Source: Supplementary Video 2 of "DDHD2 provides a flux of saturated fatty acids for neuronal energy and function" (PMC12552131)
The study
The authors culture neurons from embryonic day 16 mice, either C57BL/6J controls or mice lacking Ddhd2, an enzyme that cuts triglycerides and phospholipids to release fatty acids. Mutations in human DDHD2 cause hereditary spastic paraplegia 54. They test what losing the enzyme does to neuronal metabolism, organelles and synapses.

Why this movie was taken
It is part of the examination of mitochondria after Ddhd2 loss. It shows living Ddhd2 knockout hippocampal neurons, at 21–22 days in culture according to the matching figure; no rescue treatment is mentioned. A companion movie shows control neurons. Green is MitoTracker Green FM, a dye that labels mitochondria (200 nM, 15 min before imaging); no other structure is labelled. Single panel. Each frame is a maximum projection of a confocal stack, one every 8 s, played at 5 frames per second; the file has 37 frames and no printed clock. Scale bar 10 µm.

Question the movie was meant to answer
In neurons without Ddhd2, how are the mitochondria distributed, what do they look like, and how do they behave over time?

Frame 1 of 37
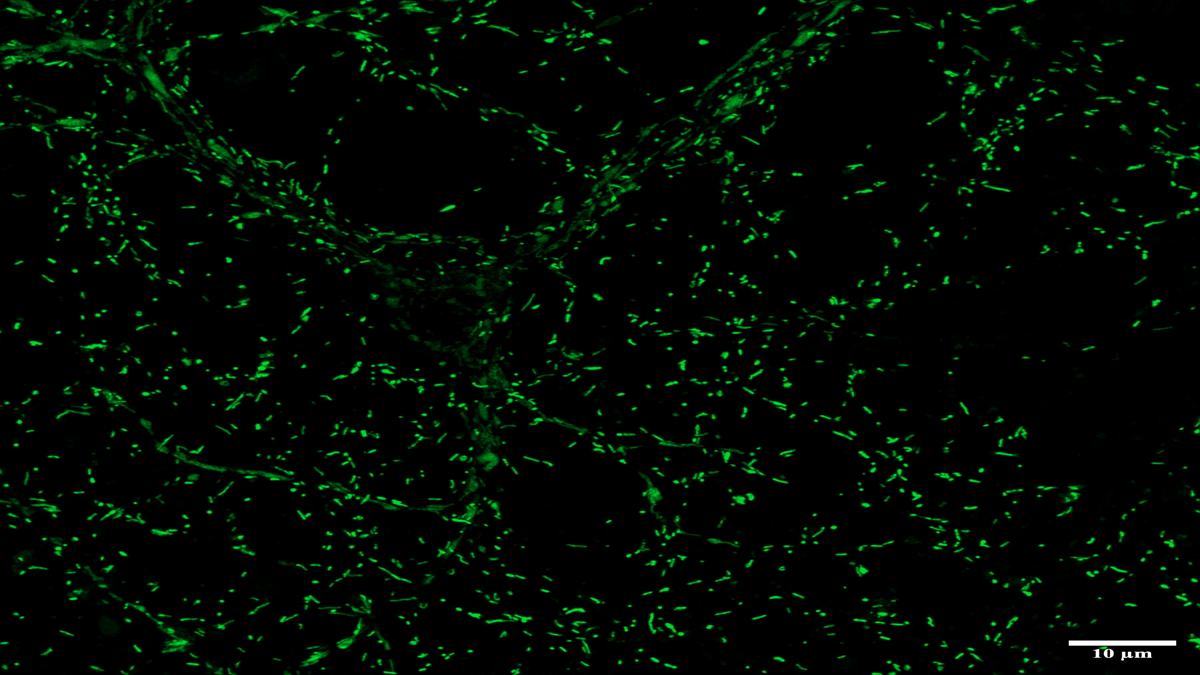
These hippocampal neurons, three weeks in culture, depend on mitochondria spread through dendrites and axons to supply ATP and buffer calcium close to synapses. In healthy neurons, kinesin and dynein carry some mitochondria along microtubules while most stay docked, and fusion and fission set their length. DDHD2 normally releases fatty acids from lipids, and these neurons lack it, so the movie asks whether mitochondria still hold their normal distribution, shape and movement when that supply is lost.

At this moment the mitochondria populate the whole arbor. Thick processes, probably dendrites, converge on a dimmer, crowded area that is likely a cell body, and they hold long, overlapping, thread-like mitochondria. Between them, short rods and dots, mostly about 0.5–2 µm long, lie separately and often in rows, tracing thin neurites, probably axons, whose membranes are unlabelled. Long dendritic and short axonal mitochondria are also typical of normal neurons, so the short ones alone do not show fragmentation caused by Ddhd2 loss; that needs the control movie. MitoTracker Green mainly reports where mitochondria are and is a poor gauge of membrane potential, so the fainter threads need not be less active. Motility cannot be judged from one frame.

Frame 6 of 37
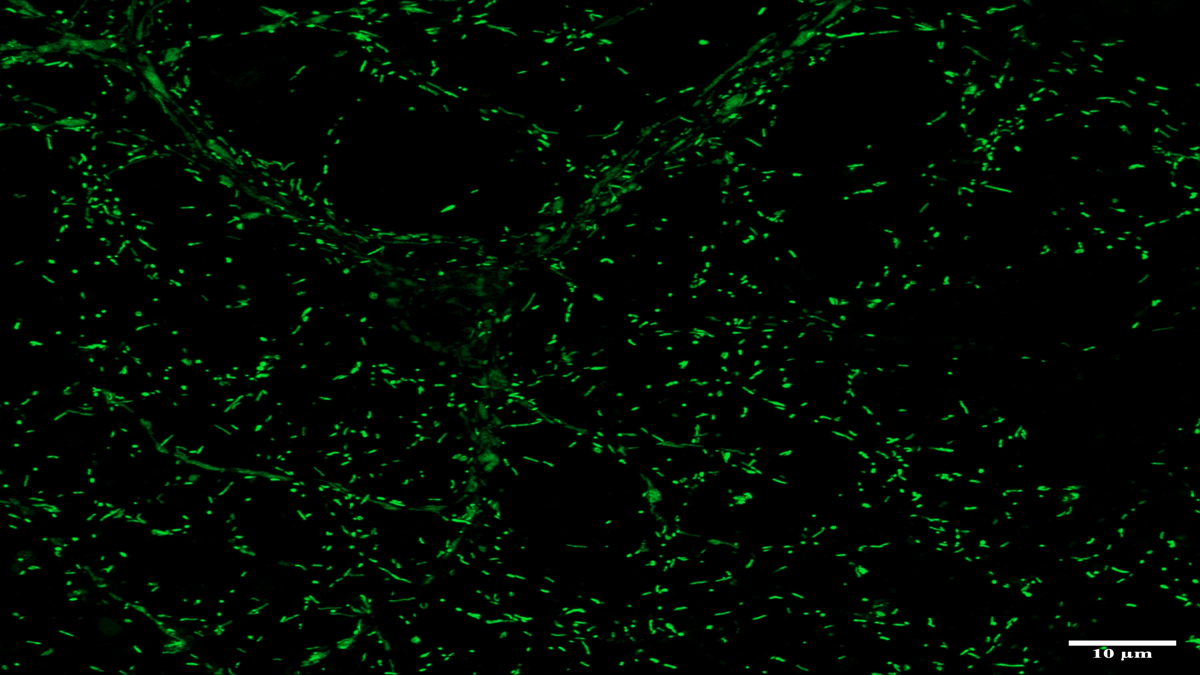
Most mitochondria in these knockout neurons stay put over these 40 s. The rows of short rods and dots hold their places, as do the threads in the thick dendrites, so the organelles are probably docked or between runs. Mature neurons normally keep most mitochondria stationary too, and this is a short window.

Transport has not stopped, however. One long, thread-like mitochondrion runs along a thin neurite toward the thick process on the upper right side of the arbor, reaching its edge at roughly 0.5 µm/s. That is the pace of motor-driven travel on microtubules, much too fast and directed for diffusion. Among the short axonal mitochondria, one rod also seems to shift several micrometres along its row, then slow. The neurites' polarity is unknown, so kinesin and dynein cannot be told apart.

At least some motors and tracks therefore still work without DDHD2. No clear division or fusion, and no general change in length, is visible.

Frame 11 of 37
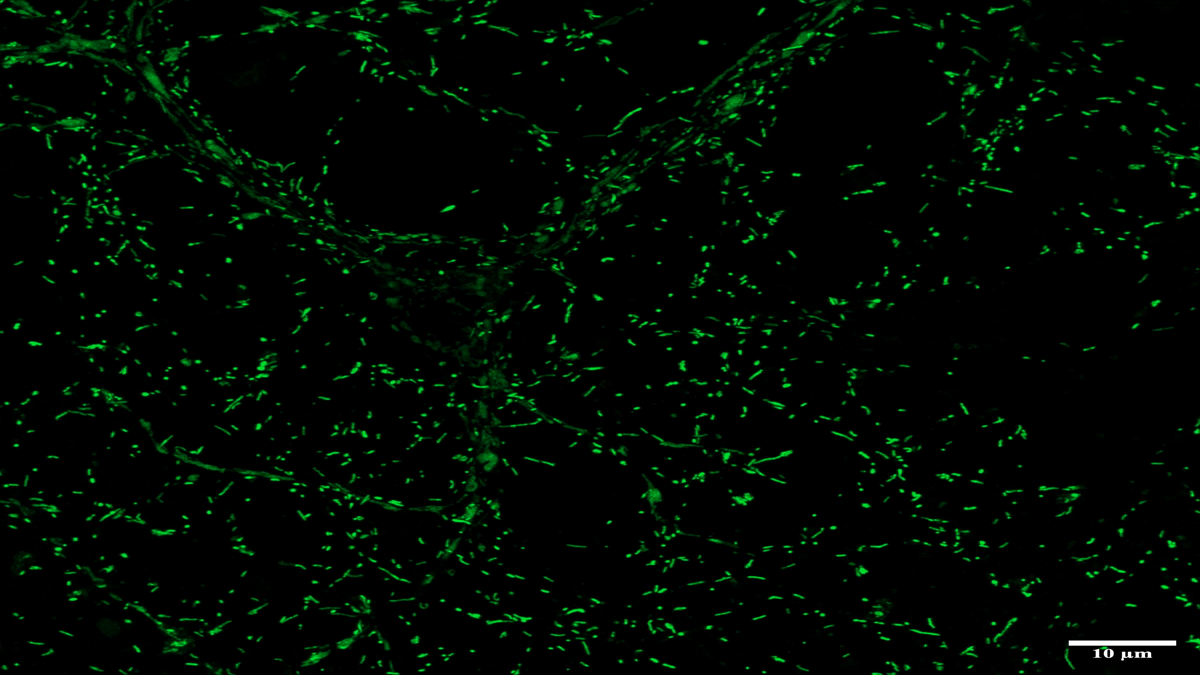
Most mitochondria remain parked through this second 40 s, so docking is persistent rather than a brief pause, while a small mobile pool keeps travelling past them. The clearest traveller is the rod that had slowed among the short axonal mitochondria. It sets off again as a thread about 2.5 µm long and covers roughly 18 µm in 40 s, back toward the thick processes. It goes fast, slows midway, then speeds up until it reaches a group of parked rods, averaging near 0.45 µm/s. Such stop-and-go runs fit motors attaching, pausing and re-engaging on microtubules, and the thread bends as it goes, probably following a curve in its unlabelled neurite.

Near the upper right thick process, a thread about 3 µm long comes out on the side facing the cell body, with the same heading as the traveller that reached the opposite edge earlier. It is probably that mitochondrion, carried straight across the process by a thin neurite that crosses it. A second one follows along the same path into the process, so this looks like a shared track.

The travellers pass most neighbours without clear fusion or splitting, so these knockout neurons can still move intact mitochondria over long distances.

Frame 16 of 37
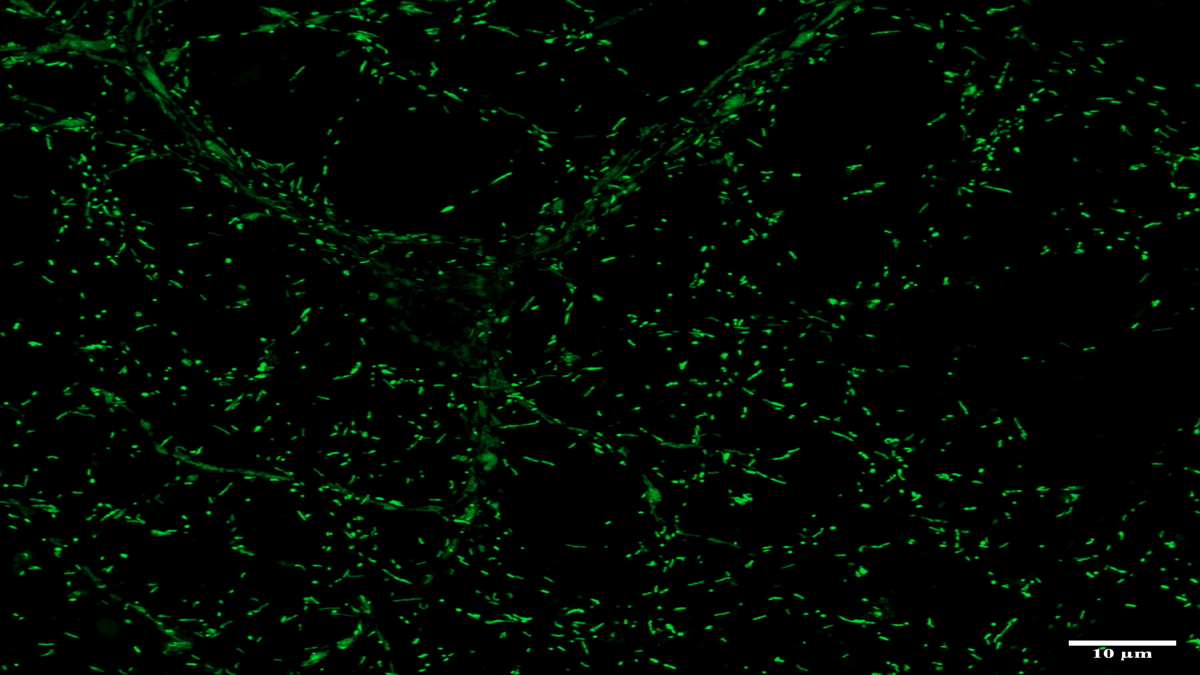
Most mitochondria in these knockout neurons are still docked. The short axonal rods keep their order in the rows, and the dendritic threads hold their layout, so two minutes of imaging has brought no general redistribution, swelling or shortening.

The mobile pool still works. In the open gap between the two upper thick processes, the thread that came out of the right-hand process keeps going, about 5 µm in the last 8 s (near 0.65 µm/s). It can be followed step by step from the process, roughly 28 µm in 64 s, and stays aligned with its path, as expected for motor-driven movement along microtubules in a thin, unlabelled neurite. Below the cell body, another long thread makes a faster run, about 17 µm in 24 s away from the scattered mitochondria where it appeared.

The earlier traveller that ran in from the sparse region now reverses. Having reached a group of parked rods, it slips past them, draws back a few micrometres and comes to lie end to end with a parked pair. This looks like the change from running to docking, perhaps with opposing motors pulling in turn. The outlines touch, so contact or fusion cannot be excluded, but none is shown.

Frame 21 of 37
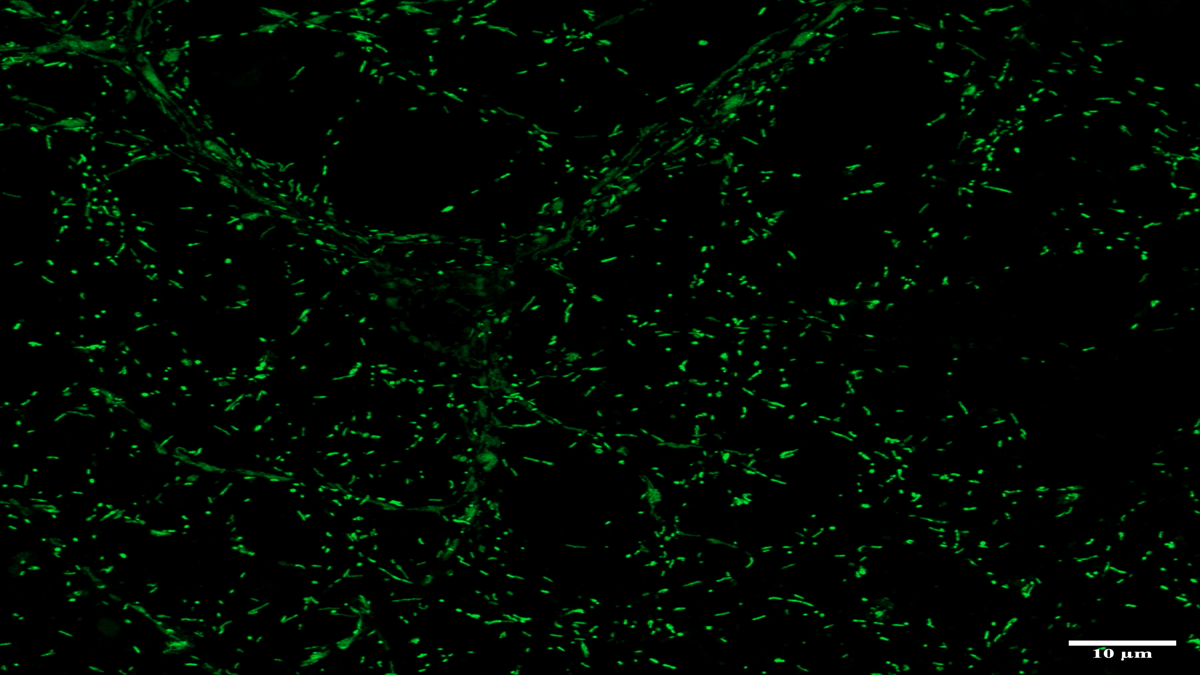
The mobile mitochondria in these knockout neurons travel one behind another along a fixed route while most neighbours stay docked. In the gap between the two upper thick processes, the leading thread moves about 3 µm in 8 s up to a bright, stationary rod. For one frame they overlap and the rod's spot holds half as much signal again; 8 s later the rod is back to its former signal and a faint streak lies beyond it. The traveller therefore slid past without handing over its contents. A second mitochondrion follows along the same line with the same heading, about 12 µm in 32 s. A third stops at the edge of the right-hand process, settling beside an already parked rod.

Slower transport also exists. On the other side of the right-hand process, a short rod creeps away from the likely cell body at about 0.15 µm/s, passing parked mitochondria in turn, which suggests weak or often interrupted motor engagement.

The traveller that drew back earlier remains beside its parked pair. The arbor's overall distribution and the mix of short and long mitochondria are unchanged after 160 s, so loss of DDHD2 is not causing rapid fragmentation or collapse on this timescale.

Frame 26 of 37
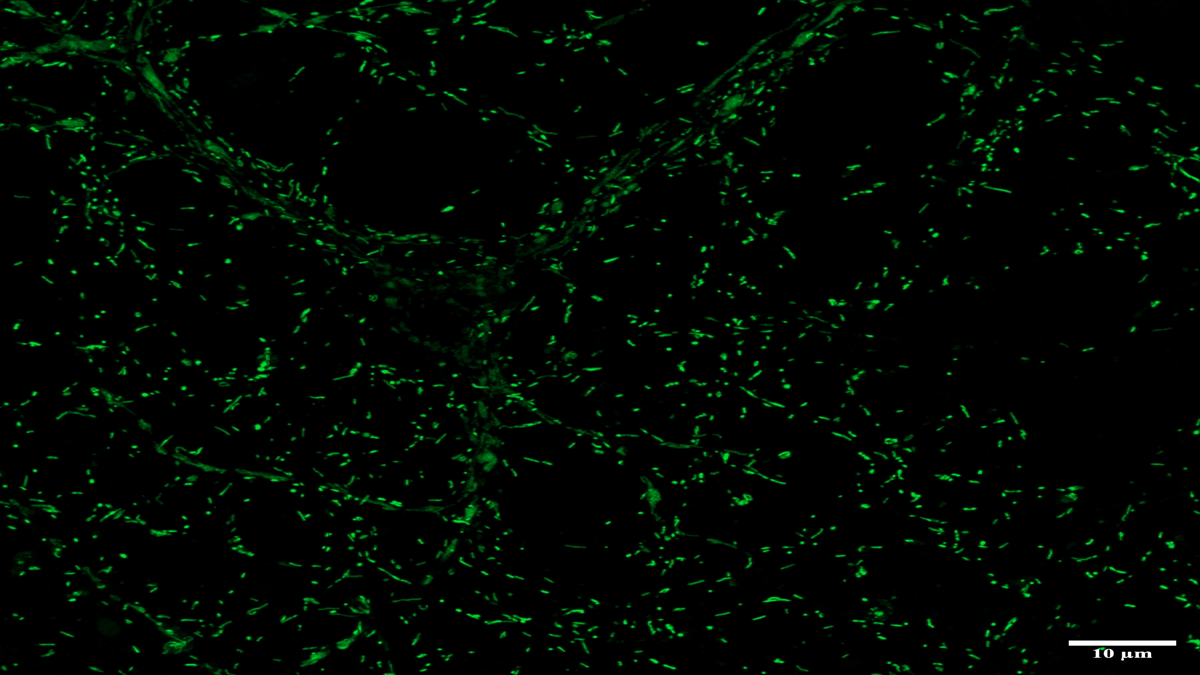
A second mitochondrion now runs right past the same parked rod, which makes passing rather than fusion the usual outcome on this route. In the gap between the upper thick processes, the follower lies alongside the bright stationary rod, then 8 s later is a beaded streak beyond it, nearly at the thick process beside the likely cell body. That is about 6 µm per 8 s, near 0.75 µm/s. By the next frame it is lost, probably among the process's mitochondria, while the bright rod keeps its place, shape and signal. The beads need not mean fission, since a mitochondrion moving during one confocal stack projects as separate dots.

Left of the cell body, another mitochondrion runs past a parked cluster at about 0.6 µm/s and reaches a dim tuft of mitochondria. A bright spot appears at the tuft's tip just afterwards and stays, so the traveller probably stopped there.

The slow rod on the far side of the right-hand process keeps creeping outward past its neighbours. Elsewhere docking and lengths are unchanged, so transport without DDHD2 is sparse, but it reuses the same routes and ranges from a creep to fast runs.

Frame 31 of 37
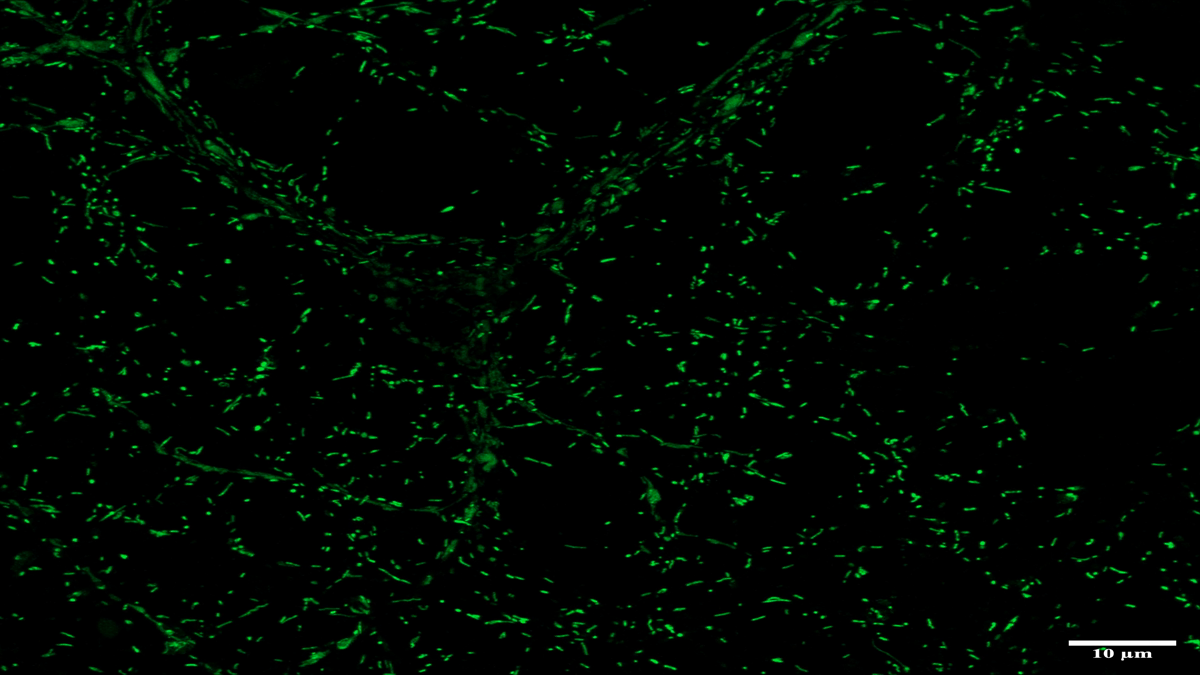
A mitochondrion probably makes the fastest run so far in these knockout neurons. In the sparse network beyond the upper right thick process, a bright thread lies at the edge of the imaged area, then is gone from that spot. About 16 s later a streak, stretched by its own movement, lies roughly 16 µm away, aligned along an arc of short mitochondria and closer to the thick process. If they are the same organelle, it averaged about 1 µm/s, which fits sustained motor-driven travel along a microtubule track; the step between is unclear, so they could be two travellers.

In the next frame the streak has become a rod about 2 µm long lying against a resident that was already there. The two then stay side by side as separate outlines for the next 16 s, so the traveller has stopped without visibly fusing.

Left of the cell body, a second mitochondrion takes the route used earlier, past the same parked cluster, and a rod then sits beside the spot where the first probably stopped. Travellers may thus share docking places as well as tracks. Elsewhere the docked rods and threads keep their places and lengths after 240 s.

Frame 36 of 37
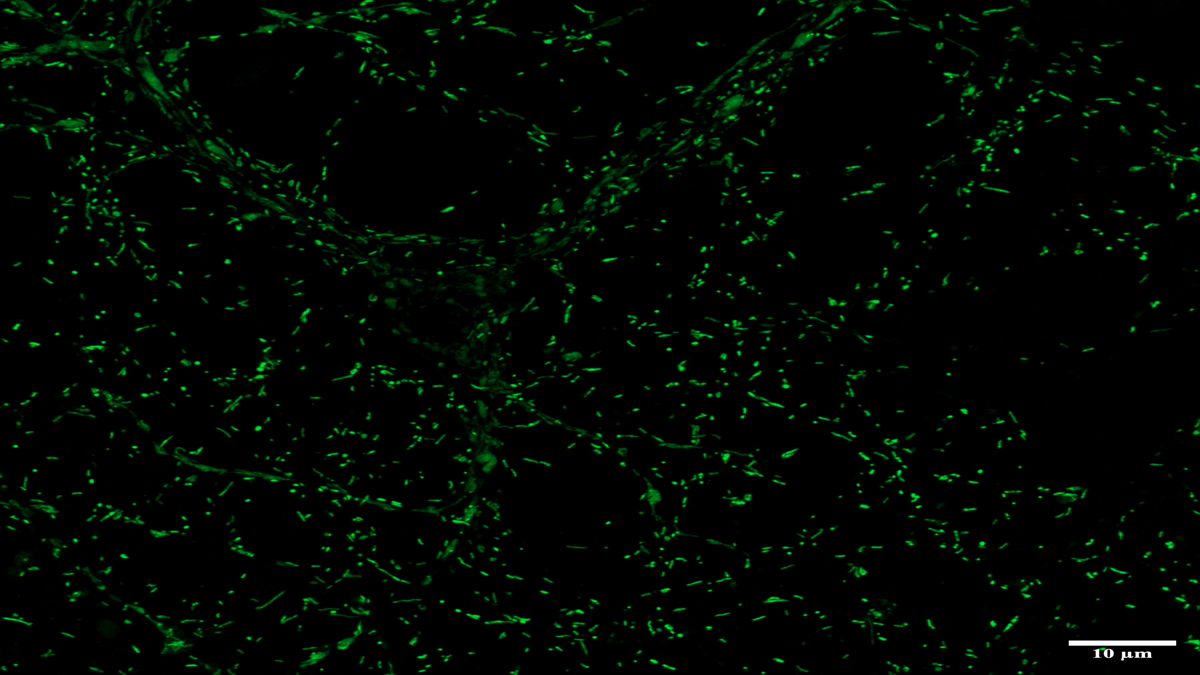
Most mitochondria in these knockout neurons are still docked after 280 s, and the mobile pool stays small. On the arc beyond the upper right thick process, the fast traveller that stopped beside a resident has now kept its place for 56 s. That is much longer than a missed step, and fits a lasting pause or docking.

The slow rod on the far side of that process continues outward, about 9 µm in 40 s past a bright parked cluster, at roughly 0.25 µm/s, so the same organelle keeps making progress where others sit still.

A docked mitochondrion can also change shape on the spot. Below the long dendrite-like process, to the left of the likely cell body, a thread that lay curled and bent now straightens to about 4 µm and its leading end moves 1.5–2 µm. This fits a pull by motors or a release of bending within one place rather than an arrival from elsewhere.

Axonal rods and dendritic threads keep their mixed lengths and arrangement, with no clear fission, fusion, swelling or clumping. Neurons without DDHD2 therefore still hold mitochondria throughout the arbor and move some of them.

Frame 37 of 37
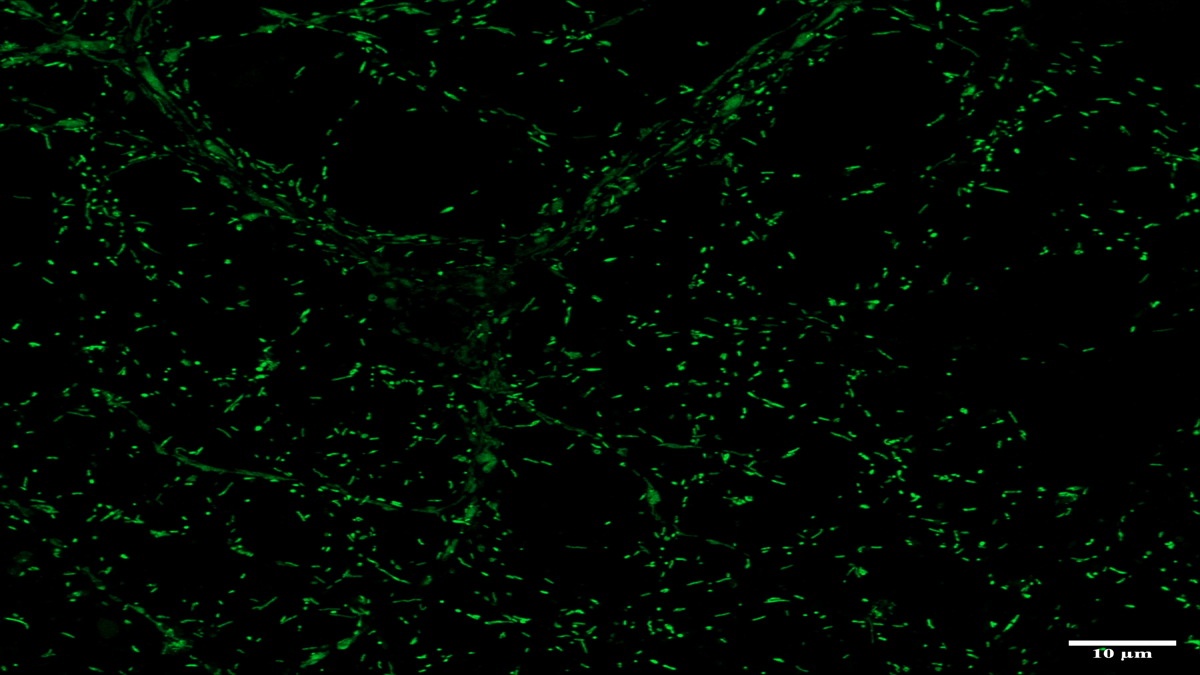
Transport continues in these knockout neurons up to the last frame. In the sparse network beyond the upper right thick process, a thread that overlapped a short rod 8 s ago now lies about 3 µm further on, away from the likely cell body, while the rod stays where it was. It is the slow traveller seen before, which has now covered nearly 40 µm in about 225 s, passing one parked mitochondrion after another. Because it came up to this rod as a separate organelle, it slid past; fission of one joined mitochondrion is unlikely. An average of about 0.17 µm/s over so long a path, always outward, fits a motor that keeps re-engaging on the same track.

On the arc nearby, the fast traveller that had sat beside a resident for 56 s has left it and lies about 2 µm further along its path. Its stop was therefore a reversible pause, and the two mitochondria part as they met.

The other axonal rods and dendritic threads hold position and length. Over about 290 s, neurons without DDHD2 keep mitochondria throughout the arbor, mostly docked, with a sparse pool moving intermittently. Whether that pool is smaller or slower than normal, or the mitochondria shorter, needs measurements against control neurons.

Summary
These hippocampal neurons hold mitochondria throughout the arbor, where they can supply ATP and buffer calcium locally. Motors carry some along microtubules while others stay docked. Without DDHD2, long, overlapping threads fill the thick, probably dendritic processes, and short rods and dots (median about 1.1 µm) line thin, probably axonal neurites. From 0 to 288 s most of both kinds keep their places and lengths: about 94% of the positions labelled at the start are still labelled at the end.

A sparse pool still travels, about a dozen that can be followed. By 40 s a thread reaches the upper right thick process at about 0.5 µm/s; a thread with the same heading then leaves its other side, crosses the gap between the upper processes and, near 136 s, slides past a parked rod. A second follows and passes the same rod near 176 s. Another traveller runs about 18 µm between 40 and 80 s, then draws back and settles beside parked rods. Near 216 s a probable run reaches about 1 µm/s; its rod pauses beside a resident for 56 s and leaves again at 288 s. The longest run is slow, nearly 40 µm at about 0.17 µm/s. No clear fission, fusion, swelling or clumping appears.

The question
Partly answered. In neurons without DDHD2, mitochondria remain spread through thick and thin processes, mixing long threads with short rods and dots (frame 1, essentially unchanged in frames 21 and 37). Most stay docked, while a few make directed runs, from a creep to about 1 µm/s, with pauses and one reversal (frames 6, 11, 16, 21, 26, 31 and 37). Motors and tracks therefore still work in at least some neurites, and neither the number nor the length of the mitochondria changes within five minutes. The movie cannot say whether mitochondria are fewer, shorter or less mobile than normal. The control movie is also mostly stationary, with a similar median length, but its field differs in density, background and brightness, so one field of each cannot rank them. Nor can the movie show whether they respire normally, because MitoTracker Green, once loaded, mainly reports location.

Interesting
First, the gap between the upper processes carries repeated traffic with one heading: two mitochondria cross it and a third stops at its edge. A single axon with uniform microtubules and one dominant motor would explain this, as would several bundled neurites. I am confident of the shared heading and unsure of its cause. Sparse axon labelling with plus-end comets would decide.

Second, travellers slide past many parked rods yet several stop right beside one, and one of these later leaves. Parking places may be shared, perhaps at synapses or through anchors such as syntaphilin; confidence is low, because crowded fields make such neighbours likely by chance. Synapse and syntaphilin labelling would test this, and photoactivating single mitochondria would show whether any contents mix during the stops.

Third, mitochondria in the likely cell body look fainter than many rods in thin neurites. Signal falls everywhere during the movie, by about a quarter in the neurites and about a sixth in the cell body, so the fading is probably bleaching and not a change in the cell body. The steady difference may come from depth, focus or dye loading, or be real; confidence is low. A matrix-targeted fluorescent protein, with TMRM for membrane potential, in knockout and control neurons would separate these.

